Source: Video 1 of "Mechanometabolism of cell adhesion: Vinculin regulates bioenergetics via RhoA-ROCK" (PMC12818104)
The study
The authors ask how the focal adhesion protein vinculin, which links the actin cytoskeleton to adhesions with the extracellular matrix, relates to energy use, shape and migration. They compare human breast cancer cells (MDA-MB-231) with and without vinculin.

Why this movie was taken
It is the parental (vinculin-expressing, untreated) example for the 2D migration assay, to be compared with a similar movie of a vinculin-knockout cell. Cells were seeded on cell culture-treated plastic in complete medium and left to adhere for 6 h before filming. Single panel, phase contrast, 10x/0.3 NA objective, no fluorescent marker; grey levels are phase-contrast brightness only. One frame every 10 min, 36 frames, so about 6 h if every frame is one time point; no clock is printed. The white bar at lower right is 50 µm. The paper's migration analysis used 6-12 h after seeding; that this movie covers exactly that window is likely but not stated.

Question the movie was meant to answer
How does a parental cell move across a flat surface over time, in path, speed and direction, and how does its outline change?

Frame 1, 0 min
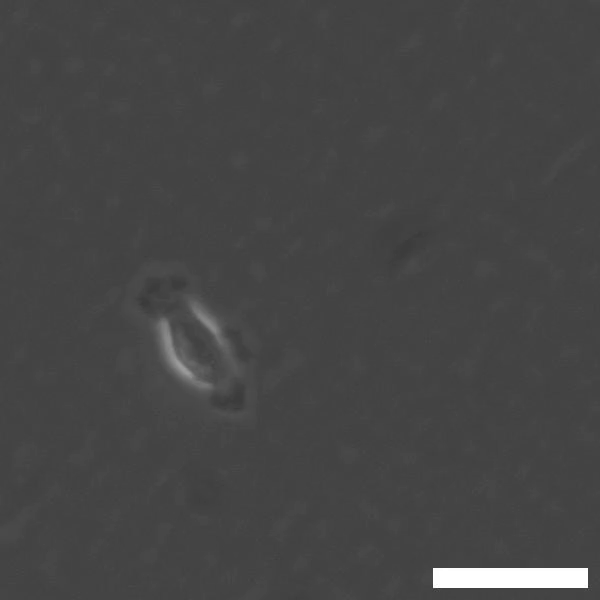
A single MDA-MB-231 cell, a mesenchymal-type breast cancer cell, is attached to plastic with no neighbour touching it, so its path should mostly reflect its own machinery. Such cells generally crawl by polymerising actin into a thin lamellipodium, anchoring it through integrins to matrix proteins adsorbed on the plastic, and pulling the body and rear forward with myosin. Vinculin binds talin and actin in these adhesions, strengthening the link that turns actin flow into traction; in other cells, losing it leaves smaller, more dynamic adhesions that couple poorly to actin (PMC4686655). Building and contracting this network consumes ATP, and so adhesion, shape and energy use may be connected. This parental cell supplies the vinculin-containing baseline for path, speed and outline; adhesions and actin are unlabelled and must be inferred.

At the start the cell is already spread and elongated, just over 50 µm long and under 20 µm wide. Its thicker central body, probably holding the nucleus, is flanked by bright phase halos, while both ends flatten into thin, dark protrusions, the upper one broader. A smaller thin patch juts from the flank near the lower end. The cell therefore has an axis but no clear front: the two ends are probably competing protrusions pulling against each other, though one could be a tail. A still frame cannot show which will win.

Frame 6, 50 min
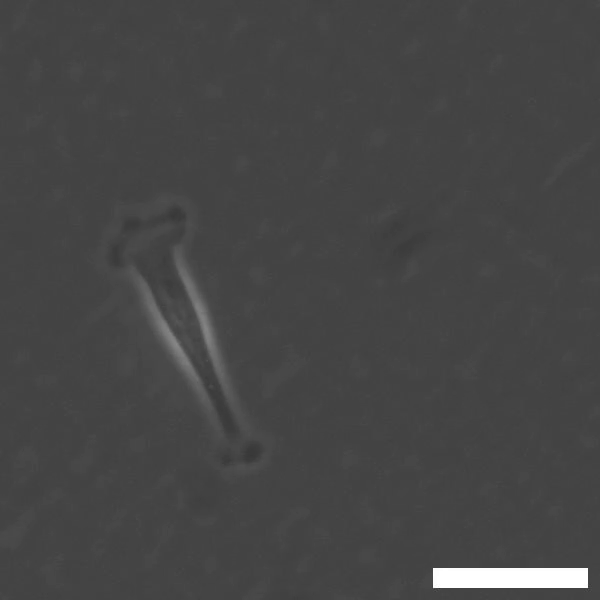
The cell is stretching between two active ends rather than simply crawling, growing from just over 50 to almost 90 µm. Both ends advance in opposite directions: the upper by about 20 µm, somewhat more slowly toward the end, the lower by about 17 µm, mostly in the first 20 to 30 min. This supports the competing-protrusion reading; the lower end is not yet a passive tail, since its small foot keeps changing shape as it extends.

The balance is now tipping upward. The upper lamella has widened from about 20 µm into a fan about 30 µm across, its dark, uneven rim probably ruffling, actin-rich edge, while the lower end has narrowed to a thin stalk. The thick body has shifted toward the fan, and the side patch had disappeared by 10 min, concentrating protrusion at the poles. As it is drawn out, the body narrows and probably flattens. Both ends presumably hold through integrin adhesions, where vinculin could help bear the tension, but neither force nor adhesion is visible here.

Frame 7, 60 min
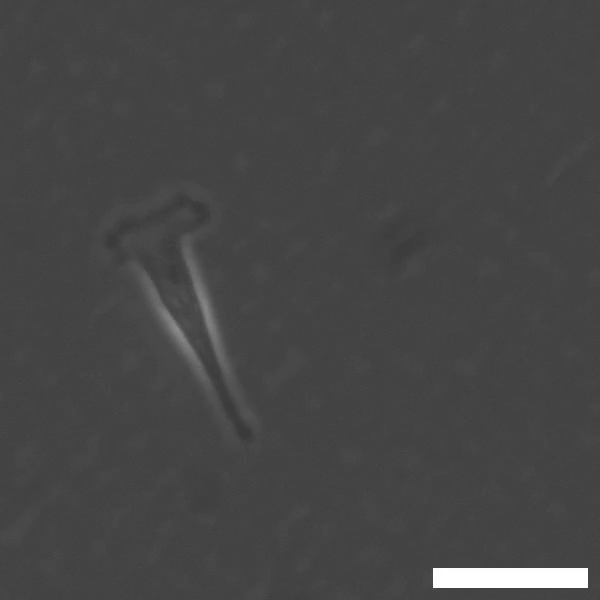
The tug-of-war seems to be resolving: the lower end has stopped protruding and become a tail, leaving the upper lamella as the front. In 10 min the small lower foot disappears and that end draws back by about 6 to 8 µm to a blunt, tapered tip. The upper lamella widens from roughly 30 to 37 µm, spreading mainly sideways: its right corner pushes out by about 5 µm, while the rest of the edge hardly advances along the cell's long axis. The cell shortens only slightly, to about 85 µm, so it is still highly stretched.

Losing the foot probably means that its adhesions released or its actin protrusion collapsed, letting tension and myosin contraction pull the stalk in. A faint thread beyond the tip may be a retraction fibre, but it is barely resolved. The thick body has shifted only slightly toward the fan, so the front is still well ahead of body movement. Retraction could yet be temporary, and the tip presumably remains anchored.

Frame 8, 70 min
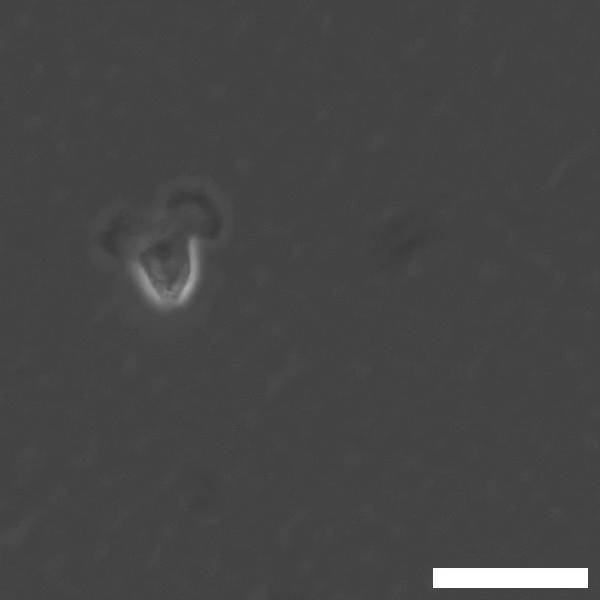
The tail has let go, and the cell has snapped forward onto its front, settling the tug-of-war. The rear moves about 50 µm toward the lamella in 10 min, while the leading edge gains only a few micrometres, so the cell shortens from just over 80 to about 40 µm. The last rear adhesions probably failed under tension, and stored elastic strain plus myosin contraction then pulled the stalk in. One frame per 10 min cannot separate quick recoil from steadier contraction, or adhesion disassembly from mechanical rupture.

The recovered cytoplasm gathers into a compact, blunt-ended body, whose brighter halo suggests that it has thickened. The front adhesions evidently held, consistent with strong anchorage there, though vinculin's part is not visible. This jump in cell position therefore comes mainly from rear release, not faster protrusion.

The lamella is now splitting into two thin lobes, about 40 µm across in all, with a weaker edge between them. These may compete to set the next direction.

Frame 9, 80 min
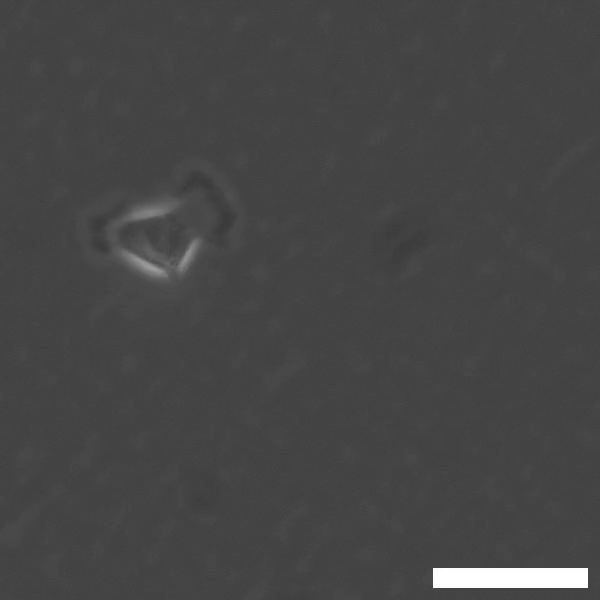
The cell is repolarising: its old front has split into two opposed protrusions, so a new tug-of-war is starting at roughly a right angle to the first. Both lobes push outward by about 3 to 5 µm, widening the cell from about 40 to nearly 50 µm, while the edge between them stops being a thin lamella and becomes a smooth, slightly concave border with a bright halo. Actin assembly has probably become concentrated in the lobes, leaving the stretch between them under tension, perhaps along a contractile actin bundle.

The rear still moves forward, but by only about 10 µm, against about 50 µm in the previous interval. Most of the recoil is therefore over, and the body is now being drawn sideways into a triangle pinned at the two lobes and a small rear point. The upper-right lobe looks favoured: it is the broader one and joins the body smoothly, whereas the left is a narrow rim outside a steep body edge. The outcome is still open.

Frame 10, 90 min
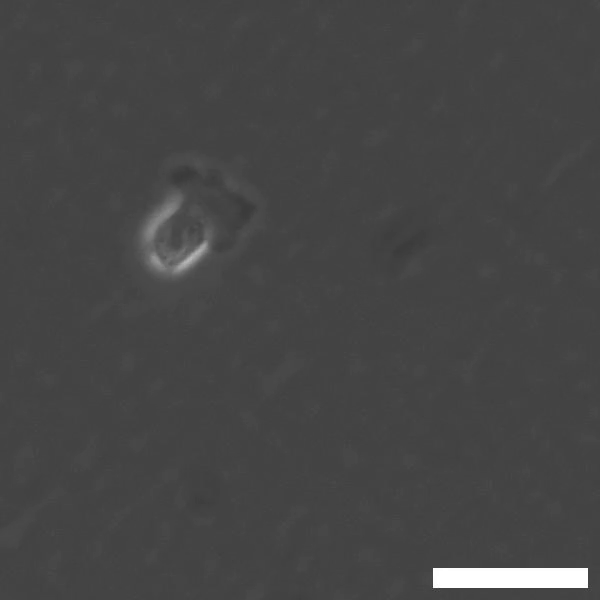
The second tug-of-war is over: the left lobe has collapsed and the cell has repolarised around the upper-right one, as its broader base suggested. In 10 min the left lobe disappears and that side of the cell pulls in by almost 20 µm. The winning lamella advances about 6 µm at its right corner and spreads into a fan roughly 30 µm across, with an uneven, probably ruffling edge. The triangle becomes a compact, rounded body behind a single thin front.

The left adhesions probably weakened or let go, allowing cortical tension and myosin to draw that side in; competition for actin-building components or Rac activity could also have starved the lobe. The order of adhesion loss and protrusion collapse is unresolved.

Unlike the earlier tail snap, this retraction is sideways: the rear point rounds off but hardly moves, and the body shifts only about 6 µm. The cell has therefore mainly chosen a direction, not yet travelled far along it.

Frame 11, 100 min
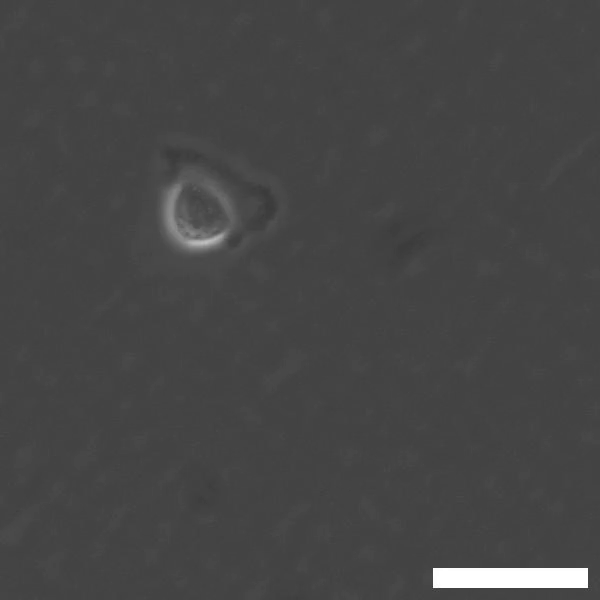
The cell is now travelling in the direction it chose: the thick body and rear move about 10 µm toward the lamella, while the front gains roughly 4 µm at its middle and 6 to 8 µm at its ends. The rear advances as a smooth, rounded edge with no visible tail, so rear adhesions are probably weak or turning over easily, letting myosin contraction and front traction bring the body up without the stretch and snap seen earlier.

The body has rounded to under 20 µm across, and its halo now also borders the side facing the lamella, suggesting a thicker body with a steeper front slope. The lamella widens from about 30 to 40 µm into a crescent, broad at the right end, drawn into a point at the upper left and narrow between. Direction is therefore less settled than the 90 min note implied: protrusion is again concentrating at two ends, which could start another contest or simply form a broad, shared front.

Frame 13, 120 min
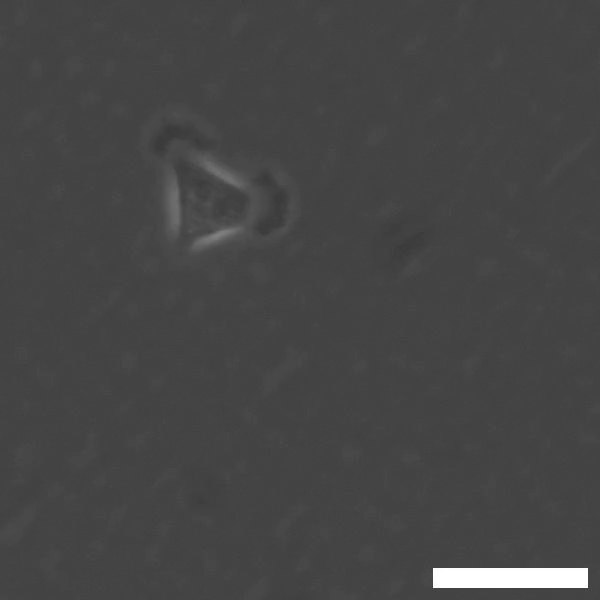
The cell has entered a third tug-of-war: its crescent front has split into two lobes, so the shared-front alternative raised at 100 min no longer fits. By 110 min the thin lamella between the lobes is gone. Both ends keep advancing, the upper-left by about 7 µm in all and the right by about 4 µm, more slowly in the second 10 min, and each becomes a separate fan roughly 20 µm wide.

A small third foot forms at the rear corner by 110 min and is lost by 120 min, yet that corner holds its place, probably still anchored. The body is drawn from a rounded mass into a straight-sided triangle, with a dimmer halo suggesting that it is flattening under tension. Contractile actin along its edges may keep protrusion confined to the corners, though actin is not visible.

Travel has nearly stalled, with the body's centre moving only about 4 µm in 20 min. Protrusion is therefore mostly reshaping the cell, and neither lobe clearly leads.

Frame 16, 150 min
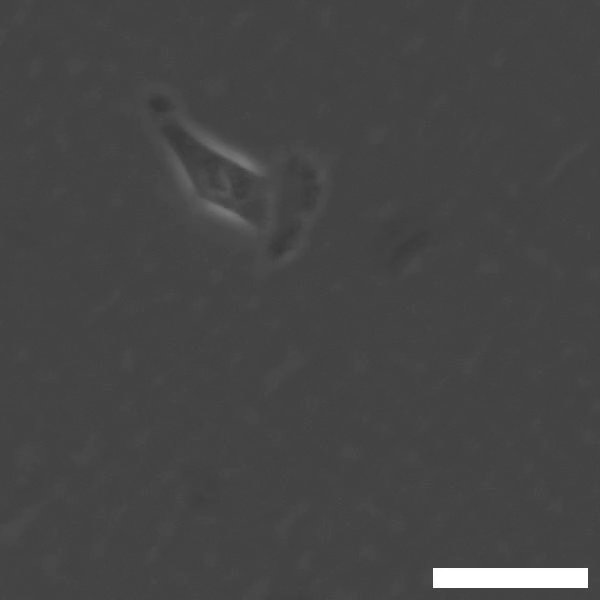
The third tug-of-war is tipping toward the right lobe as the cell loses its third anchor and stretches along a two-ended axis. The rear corner that held at 120 min gives way, rounding and moving inward by about 9 µm by 130 min and roughly 16 µm in all. Its adhesions probably weakened, letting tension between the two lobes straighten that side. The triangle becomes a skewed spindle, and the cell lengthens from about 50 to 65 µm.

Both ends still advance about 10 µm, fastest in the first 10 min, but they diverge in width. The right lobe breaks into three small patches at 130 min, then merges into a continuous lamella about 32 µm across, while the upper-left fan shrinks to a foot about 8 µm wide. Actin assembly may be shifting toward the broader front, though advance at the narrow end means it is not yet a passive tail. The body moves only about 6 µm, so this is again mainly stretching, resembling the first 50 min.

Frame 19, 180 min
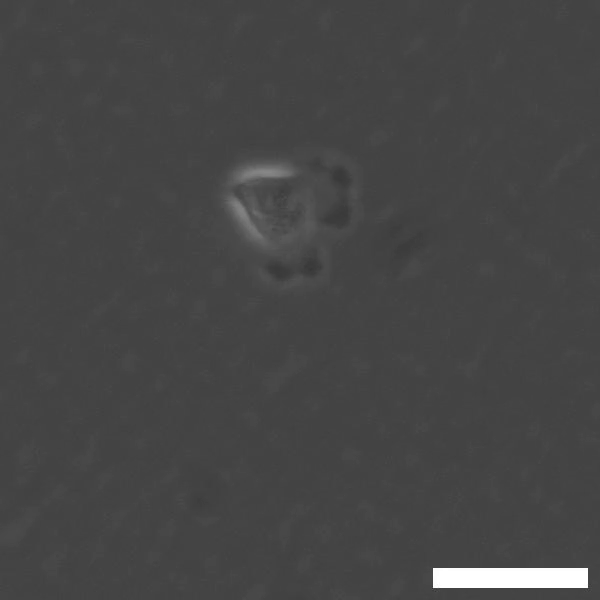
The cell has resolved its third tug-of-war in favour of the broad front, as the 150 min note suggested, by releasing the narrow upper-left foot. The foot holds and shrinks until 160 min, when the cell reaches just over 70 µm. It is gone by 170 min, and the rear then comes in by about 20 µm in each of two intervals, shortening the cell to about 45 µm. Compared with the 50 µm snap at 70 min, this retraction is spread over time, fitting sustained myosin contraction or stepwise adhesion loss better than a single recoil, though brief jumps could be missed.

The body hardly moves before release, then advances about 7 and 11 µm, so body travel again coincides with rear detachment. The right edge gains about 9 µm, mostly before 170 min.

The merged lamella did not last: by 160 min it has split into a right lobe and a lower one, now roughly 22 and 17 µm wide. Both still advance, probably sharing the actin machinery, so direction is open again and a fourth contest, between these two lobes, has begun.

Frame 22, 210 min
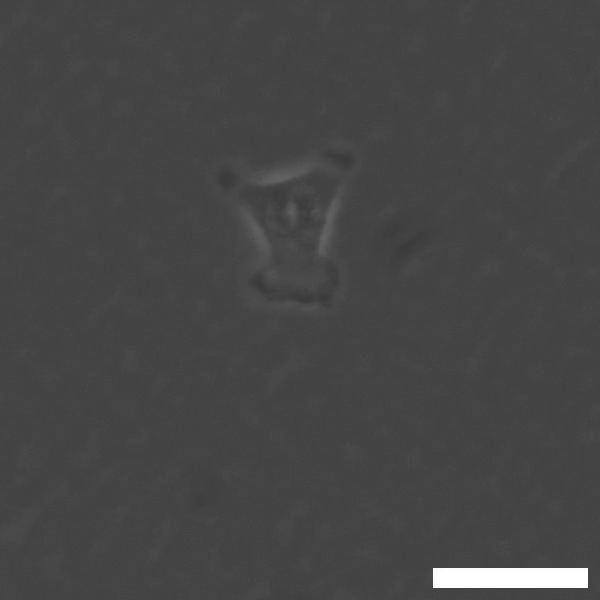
The cell is switching direction: the lower lobe becomes the main front while the right lobe collapses, a turn of roughly a right angle. The lower lamella advances about 8 µm at a steady pace and widens from about 18 to 29 µm, almost all after 190 min. Over the same time the right lobe thins to a rim, breaks into two patches by 200 min and survives only as a small upper-right foot. This opposite timing fits competition for a shared pool of actin-building components or Rac activity, though loss of adhesion on the right could also have come first.

The former rear, which had just retracted, grows a new foot from 190 min, so rear identity is not fixed. The body is now slung between three anchors, with straight or concave edges probably under contractile tension. Its dimmer halo and clearer interior, probably including the nucleus, suggest flattening. The body moves only about 5 µm: this is again reshaping, with travel perhaps awaiting release of the two upper feet.

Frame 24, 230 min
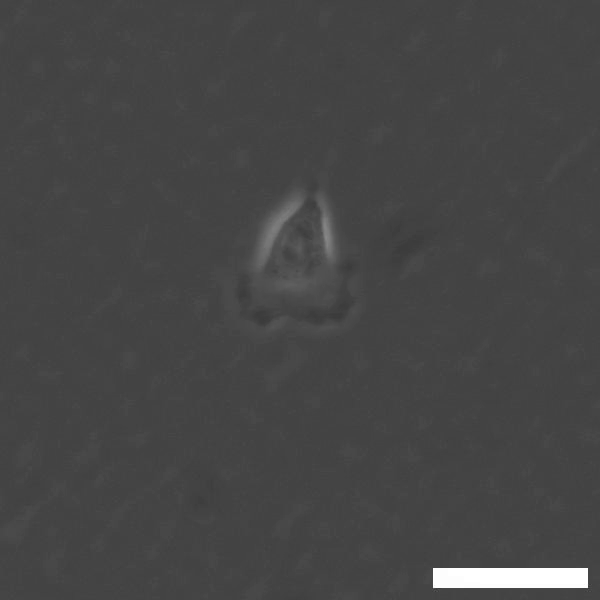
The cell has committed to the lower front by releasing both upper feet, as anticipated at 210 min, and is becoming a classic wedge: a broad lamella pulling a tapering body. Both feet are gone by 220 min, the left corner drawing in by about 18 µm and the right by about 10 µm. The left corner is then smoothed away, while the right narrows into a single tail tip with a faint thread behind it, possibly a retraction fibre or a last attachment.

The body moves about 4 µm in the first 10 min, then 9 µm, so travel again follows rear release. Its brighter flanking halos suggest that recovered cytoplasm is thickening it, probably under myosin contraction.

The lamella advances about 5 and then 3 µm while widening from 29 to nearly 38 µm, so protrusion is increasingly sideways. A shallow notch now indents its edge. Earlier fronts split into lobes, but this one remains continuous, so a new contest is only a possibility.

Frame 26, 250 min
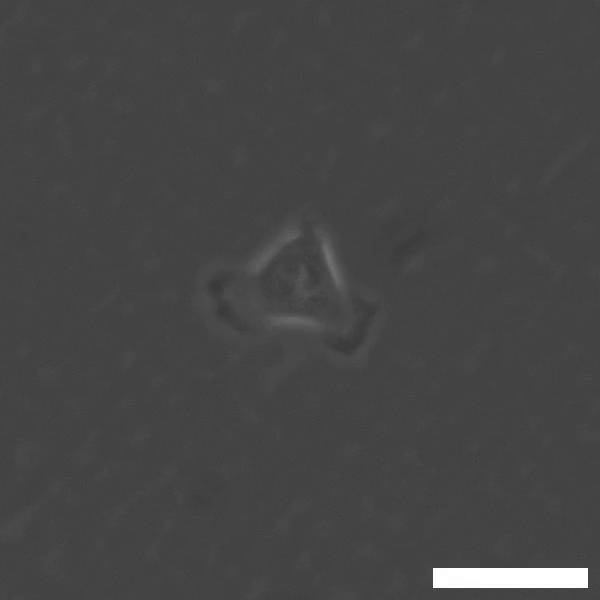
The cell has lost its single front: the notch at 230 min did mark a new split, and a fifth contest, counting that of the right and lower lobes from 160 to 210 min as the fourth, is starting at roughly a right angle to its recent travel. Its commitment to the lower front was therefore brief. By 240 min the middle of the lamella is fading between two ruffling corners, and by 250 min it is a smooth border, set back between the lobes, with a bright halo. Actin assembly has probably become confined to the two lobes, each now about 20 µm wide, while tension holds the edge between them. This edge hardly advances, whereas the left lobe extends by about 10 µm and the right by 7 to 9 µm, widening the cell from 38 to about 55 µm.

Unlike in the split at 110 min, the body keeps moving, by about 11 µm, mostly before 240 min, catching up with the stalled front. The tail tip follows by about 11 µm, also mostly before 240 min, without a snap, suggesting gradual adhesion turnover. Neither lobe clearly leads.

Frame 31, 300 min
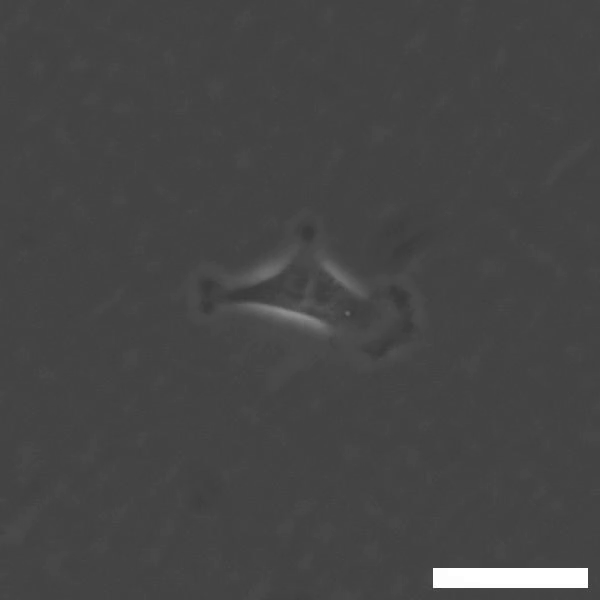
The current tug-of-war is tipping toward the right lobe, which keeps protruding while the left weakens. The right edge advances about 13 µm at a steady pace. The left lobe extends about 9 µm by 280 to 290 min, but as it does so it shrinks from a 20 µm fan to a small foot, then draws back about 6 µm by 300 min. As at 150 min, the narrowing of one lobe precedes its retreat, consistent with competition for actin-building components.

The right lamella briefly separates into two corners at 290 min; by 300 min the lower corner has drawn in by about 8 µm and a single fan remains, so an indented front need not split the cell.

The rear corner holds a small foot at 260 min, loses it and rounds off by 280 min, then grows a distinct foot on a narrow stalk by 300 min, restoring a third anchor. In that last interval the left end and the right lobe's lower corner retreat, the left arm and rear corner are drawn into stalks, and the halos brighten, suggesting a burst of contraction between anchors that probably still hold. The cell had reached almost 75 µm by 290 min and is still just over 70 µm, yet the body has moved only about 5 µm: travel again awaits release.

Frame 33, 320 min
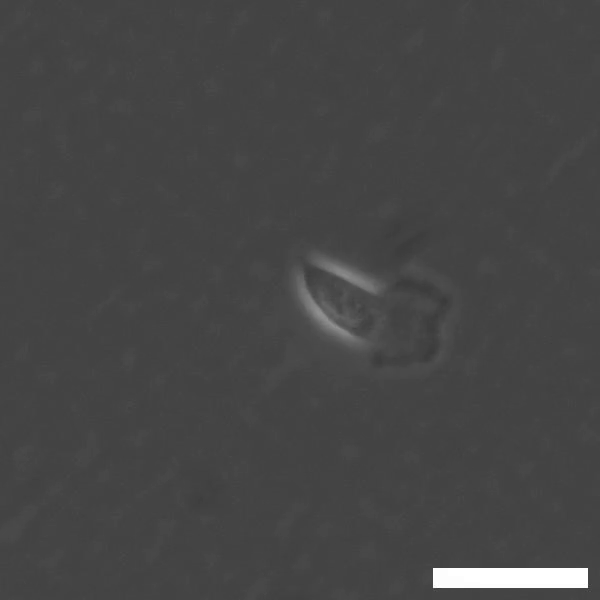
The fifth tug-of-war is over: the cell has released both rear anchors and repolarised behind the right lobe. Both small feet are gone by 310 min, the left end pulling in by about 25 µm and the upper corner by roughly 12 µm, so the cell shortens from just over 70 to about 55 µm. This follows the drawn-out, brighter-edged shape of 300 min and fits tension building until the adhesions failed, though signalled adhesion disassembly could also precede release.

The blunt rear then narrows by 320 min to a single point at the former upper corner, which barely moves while the left corner is smoothed away, so some attachment probably remains there. Brighter flanking halos suggest that the recovered cytoplasm is thickening the body, which moves about 14 µm in all.

The right lamella advances steadily, about 11 µm in all, and widens from roughly 24 to 30 µm. It remains continuous, recreating the wedge of 230 min, but its front is squaring off between corners, so another split is possible.

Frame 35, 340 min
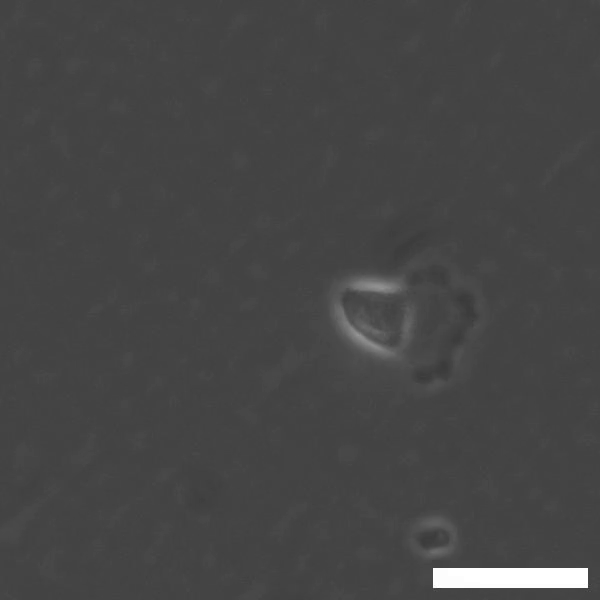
The cell is now crawling as a single polarised wedge, its rear releasing while its front holds and spreads. The pointed rear follows by about 5 µm by 330 min, then roughly 10 µm more as the tip blunts. Its remaining attachment has therefore probably given way, but in a short slide rather than the 50 µm snap of 70 min. The body moves about 4 to 5 µm in each interval, so it travels less than the rear as the cell compacts from behind.

The front advances about 9 µm while widening from roughly 30 to 37 µm. A halo now crosses between body and lamella, suggesting that the body is thickening into a steep-fronted mound, probably as myosin contraction gathers in the recovered cytoplasm.

By 340 min the previously continuous rim has become uneven, with three dark, probably ruffling patches: a gap separates the upper one, while a fainter, indented rim still joins the other two. This suggests locally uneven actin assembly. Similar breaks at 130 and 290 min did not split the cell, whereas the 230 min notch did, so the direction could still change. The small rounded object nearby does not touch the cell.

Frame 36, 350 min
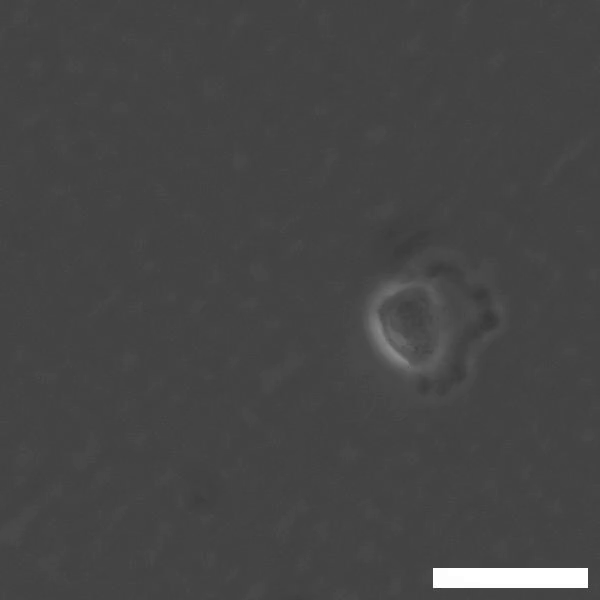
The cell ends the movie in its most coordinated crawl since the last release: rear, body and front advance together. In 10 min the rear moves about 12 µm, the body about 11 µm and the leading edge about 7 µm, nearly as far as in the previous 20 min. The pointed tail is gone, leaving a smooth, blunt rear, so its remaining adhesions have probably released, letting myosin contraction bring the body up without a snap.

The body broadens across the direction of travel from about 20 to 27 µm, and its halo dims except along the rear, suggesting that it is spreading into the lamella rather than thickening further.

The lamella widens to about 43 µm and remains continuous, but a notch deepens between its right and lower lobes, so a fifth split is possible. Over the movie, this cell moves by repeated stretching, lobe competition and rear release, with frequent turns. Vinculin's part in that pattern requires the knockout comparison.

